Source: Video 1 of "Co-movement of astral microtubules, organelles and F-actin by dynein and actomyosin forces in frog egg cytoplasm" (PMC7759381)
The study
The authors use cell-free, actin-intact interphase extract from Xenopus laevis eggs, held between two passivated coverslips about 20 µm apart. Artificial microtubule organizing centers (MTOCs; beads carrying an activating anti-Aurora kinase A antibody) nucleate microtubule asters. They ask how microtubules, organelles and F-actin move relative to one another.

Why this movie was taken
To show structural detail near one MTOC at higher magnification than most of the paper's 20x imaging. Spinning disk confocal, 60x objective; no inhibitor is mentioned. Four panels of the same field: top left, microtubules (tubulin-Alexa Fluor 647, cyan); top right, endoplasmic reticulum (the membrane dye DiI, red); bottom left, F-actin (Lifeact-GFP, green); bottom right, merge. The MTOC is at the center of each panel. The printed clock runs from 0 to 204 s; the frame interval is not stated. Scale bar 20 µm. There are no whole cells in the field.

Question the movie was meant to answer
What do the microtubules, ER and F-actin each do around an MTOC during the early period of aster assembly, and how do their arrangements and movements compare?

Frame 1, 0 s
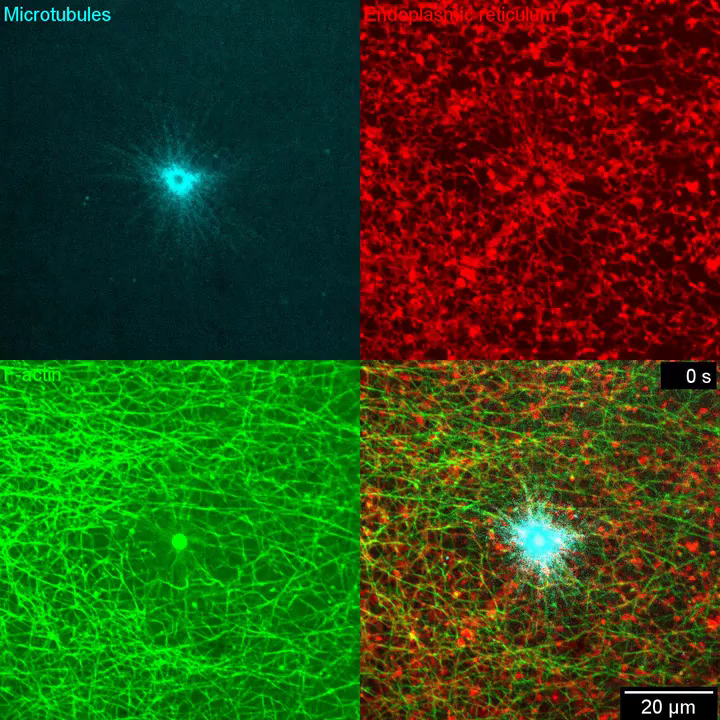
This is undiluted frog egg cytoplasm without the egg: interphase extract that keeps its tubulin, membranes and actin, spread in a thin layer. The antibody on the bead recruits and activates Aurora kinase A, so the bead acts like a centrosome and nucleates microtubules with their plus ends outward. In eggs, such asters grow to span the cytoplasm, and dynein and other motors move organelles along them and help position centrosomes. ER can also ride growing tips or slide on microtubules, while actin can resist, anchor or be carried along. The movie asks whether the three networks move together or slip past one another.

At 0 s the aster is already nucleated but young. Microtubules are dense within about 5 µm of the bead and thin out to sparse rays reaching roughly 15–20 µm. The ER still fills most of the field as a random mesh of tubules and brighter clumps, but it already responds to the aster: fine tubules near the bead run radially, and membrane is densest 4–5 µm from the bead's center, outside a thin membrane-poor rim. F-actin has assembled into a field-wide network of crossing bundles, sparser around the bead, so it probably formed independently of the aster. The bead's own glow in the Lifeact channel may not be F-actin. One frame cannot show whether actin was cleared there or never assembled, nor anything about movement.

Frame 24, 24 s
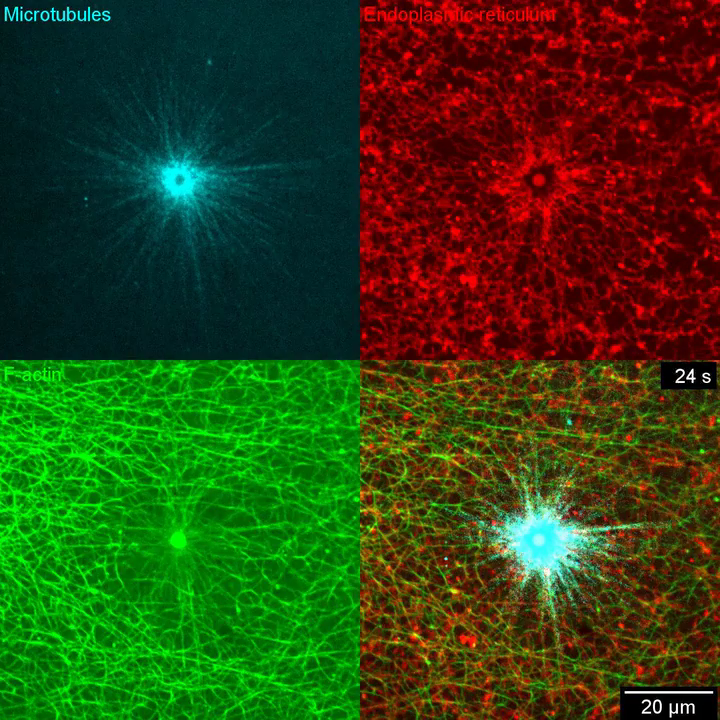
The aster is expanding quickly by plus-end growth. Rays that reached about 15–20 µm now extend 20–29 µm in most directions, and one microtubule bundle reaches about 32 µm. That front advance of roughly 0.4–0.5 µm/s is close to the 30 µm/min plus-end polymerization measured in this extract (PMC5207775), although fainter rays may have been missed at 0 s. The bead stays put, as expected if pulling forces are roughly balanced, or if it is held to the glass.

The ER follows this geometry: its ring brightens about 5 µm from the bead, the membrane-poor rim inside it widens slightly, and tubules straighten along the rays. The membrane around the bead creeps outward rather than inward, at about 0.03 µm/s, so tip attachment, sliding or drag fits better here than dynein.

F-actin reorganizes locally: radial bundles appear above and below the bead, parallel to microtubule rays, and crossed mesh within 10 µm thins. The distant network keeps its crossed layout but is not still. To the right of the bead, mostly ahead of the visible rays, F-actin and ER move away together at about 0.15 µm/s. Contraction of the wider actin gel, which is known in egg extract (PMC7173961), may pull them. Some DiI bleed-through could contribute where ER strands coincide.

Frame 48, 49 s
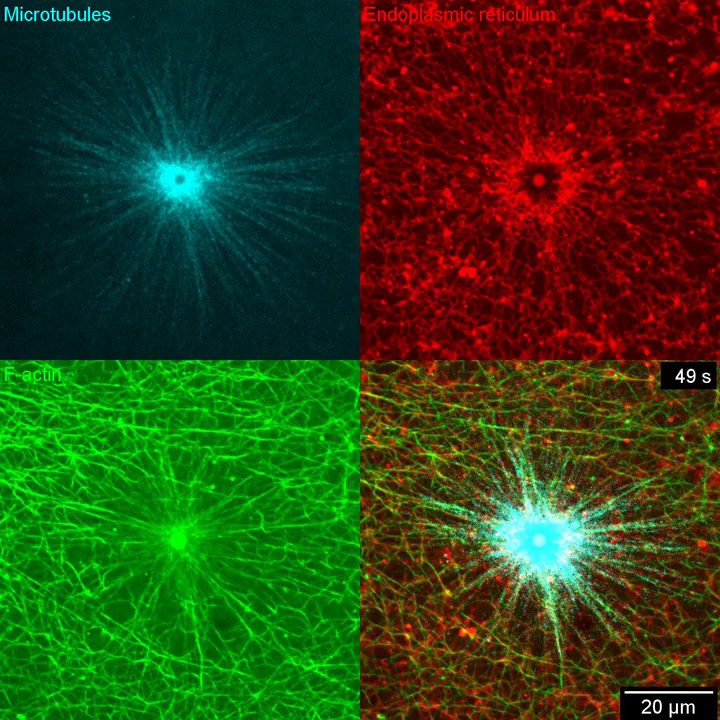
The cytoplasm around the aster is now spreading outward while the aster grows through it. Microtubule rays reach roughly 25–37 µm, and the sectors between the first long rays have filled. The front gains perhaps 5–7 µm in 25 s, slower than before. The dense core widens too, so growth probably combines plus-end elongation with continued nucleation, although bundling also brightens rays.

The ER becomes more radial, its ring broadening to about 10 µm from the bead and straight tubules extending beyond. Its gap widens to about 4.5 µm from the bead's center. ER features near the bead move outward at about 0.03 µm/s in nearly every direction, so the gap opens by outward movement of membrane, not by failed inward transport. F-actin drifts the same way at a similar speed, and both move faster, about 0.06 µm/s, beyond 28 µm. The cause is unseen; the rays could carry the networks, or the surrounding gel could pull them.

F-actin alignment spreads from a few bundles to most of the zone within 20 µm, with a long curved bundle following a microtubule ray below the bead. Distant bundles keep their crossed layout. Lifeact strands thicken right up to the bead, where ER is excluded. Rotation of existing bundles or assembly along microtubules could both explain this. The bead stays in place.

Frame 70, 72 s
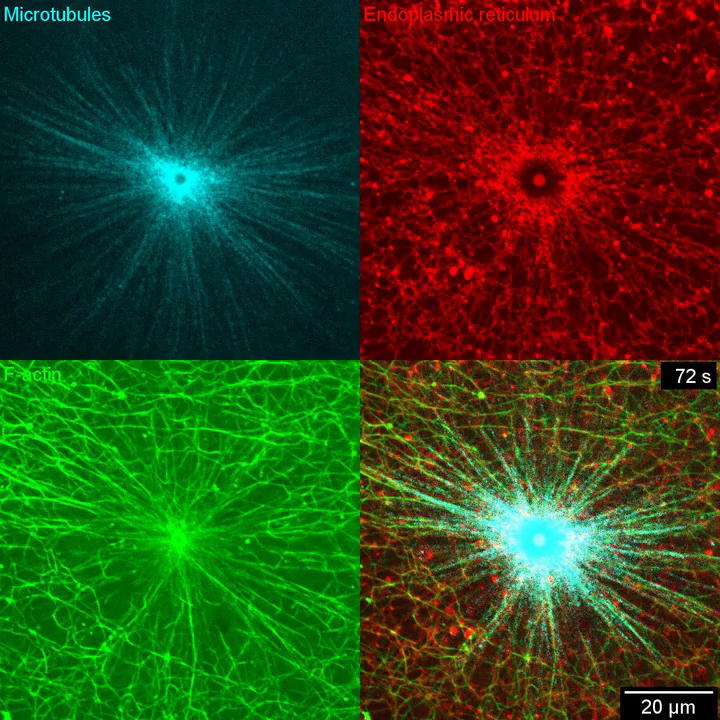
The aster has now outgrown the field: microtubule rays reach the left and right edges, about 40 µm from the bead, so the front's speed can no longer be measured in those directions. Rays fill nearly every sector, consistent with continued nucleation and plus-end growth.

The ER now moves in different directions in different places. Near the bead the network still creeps outward. One membrane clump left of the bead travels roughly 4 µm away from it (almost 0.2 µm/s), about twice as fast as the ER and F-actin around it, which also drift left; a clump closer to the bead barely moves. Far up-right, about 40 µm out, another clump starts inward and covers 3–4 µm, about when the aster's front nears it. Inward pull by dynein on newly arrived microtubules is a good candidate for that run. The ER ring broadens to roughly 13 µm, and its inner gap becomes more cleanly bounded.

F-actin bundles align radially over a wider area, especially left and below, although bundles above still cross the rays. Some of those crossing bundles ease 1–2 µm toward the bead with the ER there, while the strongest one holds its distance. Displacement of existing actin is therefore likely, although the thinning mesh also suggests disassembly.

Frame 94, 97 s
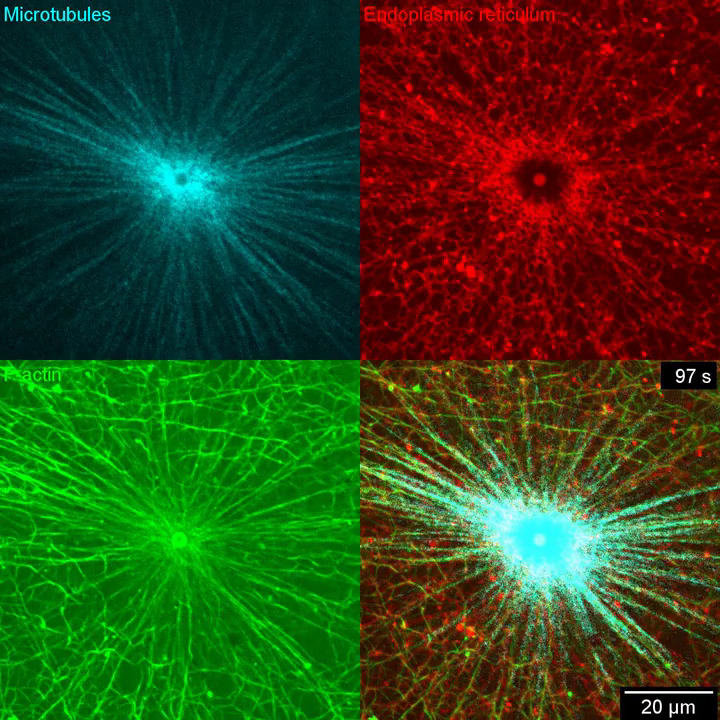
The aster's networks are now streaming outward together near the bead. Microtubule rays thicken into strong bundles up-left, right and down-right, and bright marks along them move away from the bead at about 0.05–0.06 µm/s. That is far below plus-end growth, so the microtubules themselves are probably sliding or being carried outward, which would also make the core more diffuse. Bleaching alone would not brighten the rays.

ER and F-actin within about 20 µm move outward at nearly the same speed, roughly 0.05 µm/s. The ER gap widens to about 6 µm in radius as its edge moves out, and the ring shifts with it. Farther out the movement weakens or reverses. Down-left, ER and F-actin both drift inward and the paired membrane clumps come 1–2 µm closer. Up-right, the larger clump keeps moving in, by about 4 µm (0.15 µm/s), faster than the ER around it. Dynein could drive that clump. Outflow meeting slower cytoplasm may help pack membrane into the ring.

F-actin bundles become straighter and more closely parallel to the rays, especially left and right. Above the bead, rays pass through bundles that still cross them, so microtubules can penetrate actin without first clearing or aligning it. The bead itself barely moves.

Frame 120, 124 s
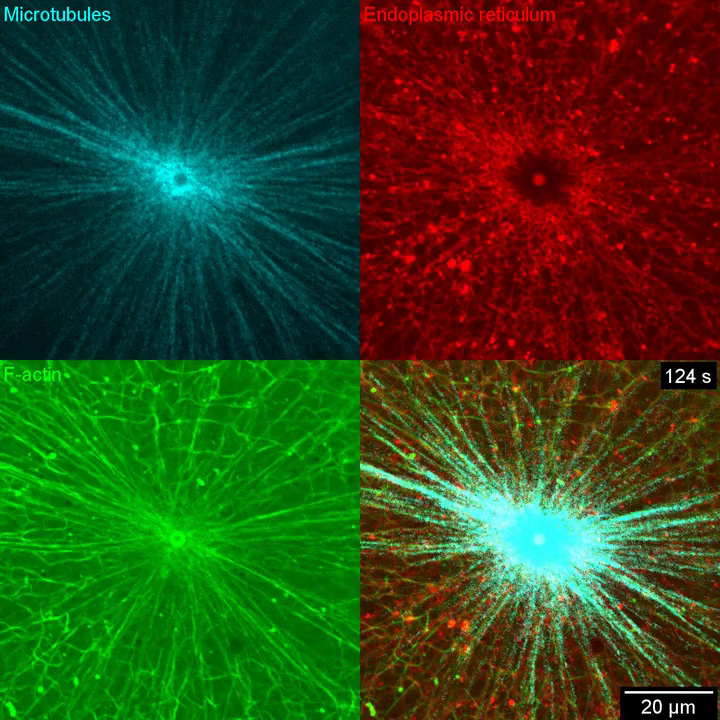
The aster is now remodelling the cytoplasm around it more than it is extending, and all three networks flow outward around the bead. Marks on the microtubules move out at about 0.07 µm/s, and ER and F-actin within 20 µm at about 0.05 µm/s, in every direction. Rays fan into the remaining sparse sectors, especially below the bead, while the core looks more diffuse, consistent with nucleation and elongation plus outward sliding. Beyond 20 µm the microtubules keep their speed, but ER and F-actin lag at 0.03–0.04 µm/s, so the rays slip past them there.

The ER becomes more radial out to the field's lower part. Its bright ring fades and moves out to about 9–10 µm, and the gap widens slightly, to about 6.5 µm, its edge fraying into strands. The large up-right clump pauses, ending about 1 µm farther out. The paired clumps down-left hardly change their distance from the bead, so inward transport is not sustained on any of them.

F-actin changes most below and down-left, where radial bundles replace much of the open mesh and crossed remnants persist farther out. Above the bead, the crossing bundles become fainter and more fragmented, suggesting disassembly or severing as well as displacement, though bleaching or focus drift could add to the fading.

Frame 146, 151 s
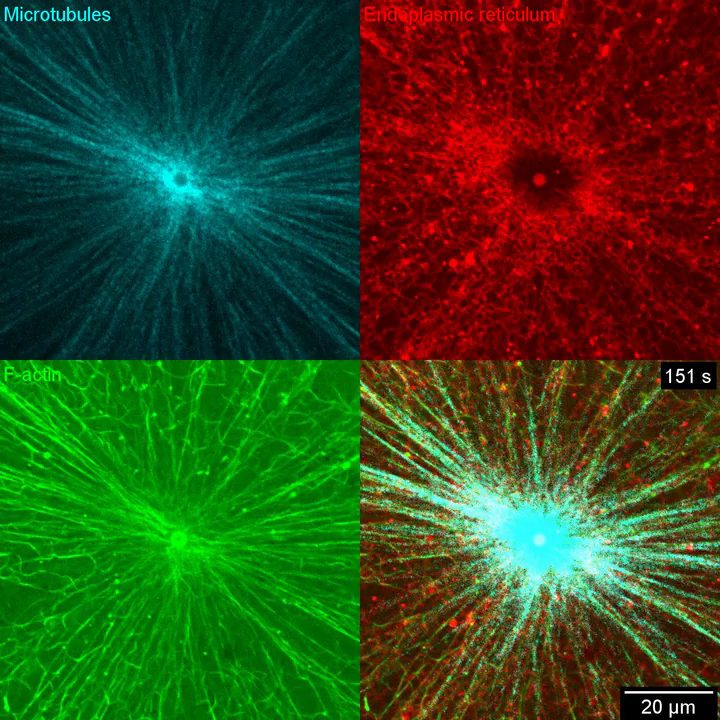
The membrane around the aster keeps being carried outward, even as it looks thicker. The ER's densest zone moves out from about 9–10 to 12 µm from the bead, most strongly up-left and down-right along the axis of the densest microtubule bundles, and the gap widens to about 7 µm. ER, F-actin and marks on the microtubules all move outward within 20 µm at about 0.05–0.07 µm/s, fastest up-left. So the thicker membrane is being shifted and compacted rather than drawn in: its share near the bead does not rise. This also explains the gap without requiring dense microtubules to block inward traffic, although they may still exclude membrane.

Two clumps go against this stream: the up-right one and one of the paired clumps down-left each creep roughly 2 µm inward. Slow dynein-driven transport could explain them, acting on single cargoes while the network moves the other way.

Microtubule rays fill in above and below the bead, consistent with continued nucleation and growth. F-actin keeps aligning with them: long parallel bundles strengthen up-left, and much of the curved mesh down-left gives way to radial strands. Above, crossing bundles become thinner and shorter while microtubules extend past them. Severing or disassembly probably accompanies realignment, although a focus shift could contribute. The bead remains nearly stationary.

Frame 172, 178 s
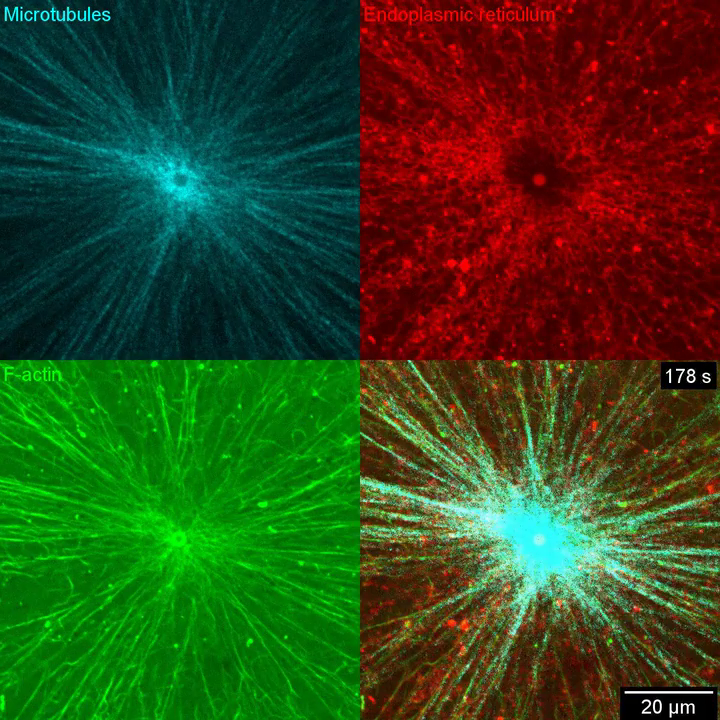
One large membrane clump now runs inward against an outward-moving cytoplasm. The clump up-right of the bead covers about 3–4 µm toward it in 27 s (roughly 0.15 µm/s), the speed and direction expected of dynein, although no motor is labelled. Meanwhile ER and F-actin within 20 µm, and marks on the microtubules, keep moving outward at about 0.05–0.06 µm/s. The clump therefore slips against all three networks. The paired clumps down-left draw closer, but the nearer one gives back about 2 µm outward. Organelle load, motor number or tethering to actin may set each clump's behavior.

The ER gap becomes lopsided because membrane retreats above the bead, to about 10 µm, while it stays 5–6 µm away below and down-left; the bead holds still. Because the microtubule core is fading without the gap closing, exclusion by microtubule density alone looks unlikely, whereas outflow accounts for a gap that keeps opening.

Microtubules keep redistributing from the core and up-left bundle into other rays, notably one above the bead. F-actin there is now mostly radial, with few crossing remnants, and is dimmer, consistent with alignment plus disassembly, although bleaching may contribute.

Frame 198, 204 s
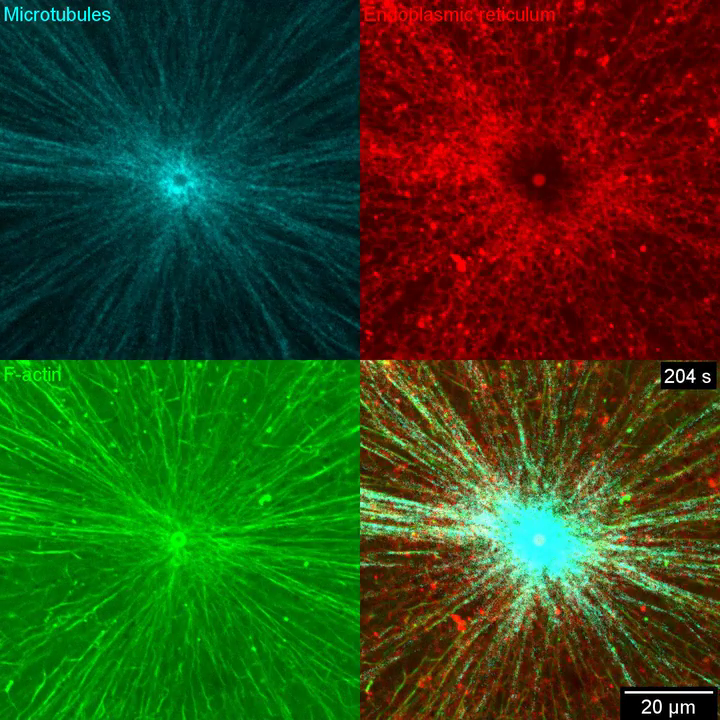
The aster is evening out while its networks continue to stream outward: the core and up-left bundle fade, the rays above and down-left of the bead weaken, and one down-right strengthens. Microtubule marks, ER and F-actin within 20 µm still move away from the bead at about 0.04–0.06 µm/s. Turnover by dynamic instability, rebundling and outward sliding fits the fading core, though bleaching or focus drift may contribute.

The clump up-right of the bead stalls, then ends about 2–3 µm farther out, so its inward run was transient. Such a reversal suggests competing motors, or release into the outward stream. The paired clumps down-left merge or touch and drift about 1 µm outward. ER thickens up-left, its densest zone now 13–14 µm out, while its gap persists at nearly 8 µm and becomes somewhat rounder.

F-actin bundles become denser and straighter beside the left-hand rays, and curls up-right are lost, but crossing pieces persist above and left. Over the movie, microtubules lead in radial order, and actin and ER follow. Near the bead the three networks then move outward together, more slowly than plus ends grow, while farther out ER and F-actin lag and single ER clumps slip in both directions. The bead stays put throughout.

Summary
Activated Aurora kinase A makes the bead act as a centrosome in undiluted egg cytoplasm. Microtubules grow from it, and the membranes and actin already present reorganize around them. At 0 s the aster reaches 15–20 µm, within a mostly random ER mesh and crossed F-actin bundles. By 49 s rays reach 25–37 µm, and by 72 s they leave the field, consistent with plus-end growth. New nucleation probably helps fill the sectors between rays by 97–151 s.

The ER becomes radial and forms a ring, faint at 0 s and clear by 24 s. The membrane-poor gap widens from about 3 to 8 µm from the bead's center, and the ring moves from 5 to 13–14 µm, becoming broad, uneven and densest up-left. The gap opens because the network around the bead moves outward: from about 72 s, ER, F-actin and marks on the microtubules all move away within 20 µm at roughly 0.05–0.07 µm/s. F-actin alignment begins near the bead by 24 s and spreads outward, while crossing bundles thin. The bead hardly moves; balanced forces or attachment to the glass could hold it.

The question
The movie answers arrangement clearly: microtubules extend radially first, and ER and F-actin then take on the same radial order (0, 49, 97 and 151 s). ER is excluded next to the bead, whereas actin-channel strands run closer to it. By 204 s F-actin is mostly radial, with crossing remnants.

Movement has two parts. Within 20 µm the three networks largely co-move outward, ten times slower than plus ends grow, so this is probably transport of microtubules as well as of the networks around them. Co-movement is incomplete: beyond 20 µm microtubules keep their speed while ER and F-actin lag, and between 49 and 97 s some ER and F-actin there drift inward. Single ER clumps also slip. One up-right of the bead ran from about 41 to 34 µm (49–97 s), paused, came in again (124–190 s), then moved back out. The movie identifies no motor, and actin displacement cannot be fully separated from turnover.

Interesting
1. The ER gap widens although the microtubule core fades, at a pace matching the outward movement of all three networks. Plus-end-directed motors, microtubule sliding or pulling by the surrounding actin gel could drive it; a bead-associated matrix may add exclusion. I am confident of the outflow, not its cause. Inhibiting dynein, kinesin-1, kinesin-5 or myosin II, and tracking inert particles of graded size, would separate these.

2. Actin mesh thins from the inside out: within 10 µm by 24 s, and beyond 30 µm mainly after 97 s, while radial bundles persist. Uniform bleaching would not give that order. Microtubules might align and carry actin away, or crossing bundles might be selectively severed. I am fairly sure of the pattern. Photoactivated actin marks, with myosin II or formin inhibition, would distinguish displacement from turnover.

3. Microtubules, F-actin and ER become enriched up-left of the bead by 151 s, where the outflow is also among the fastest. Existing actin bundles may guide rays, or microtubule bundles may recruit both networks. The shared bias is fairly clear, but causality is a guess from one aster. Many asters could be compared with their starting actin orientation, with and without actin depolymerization.

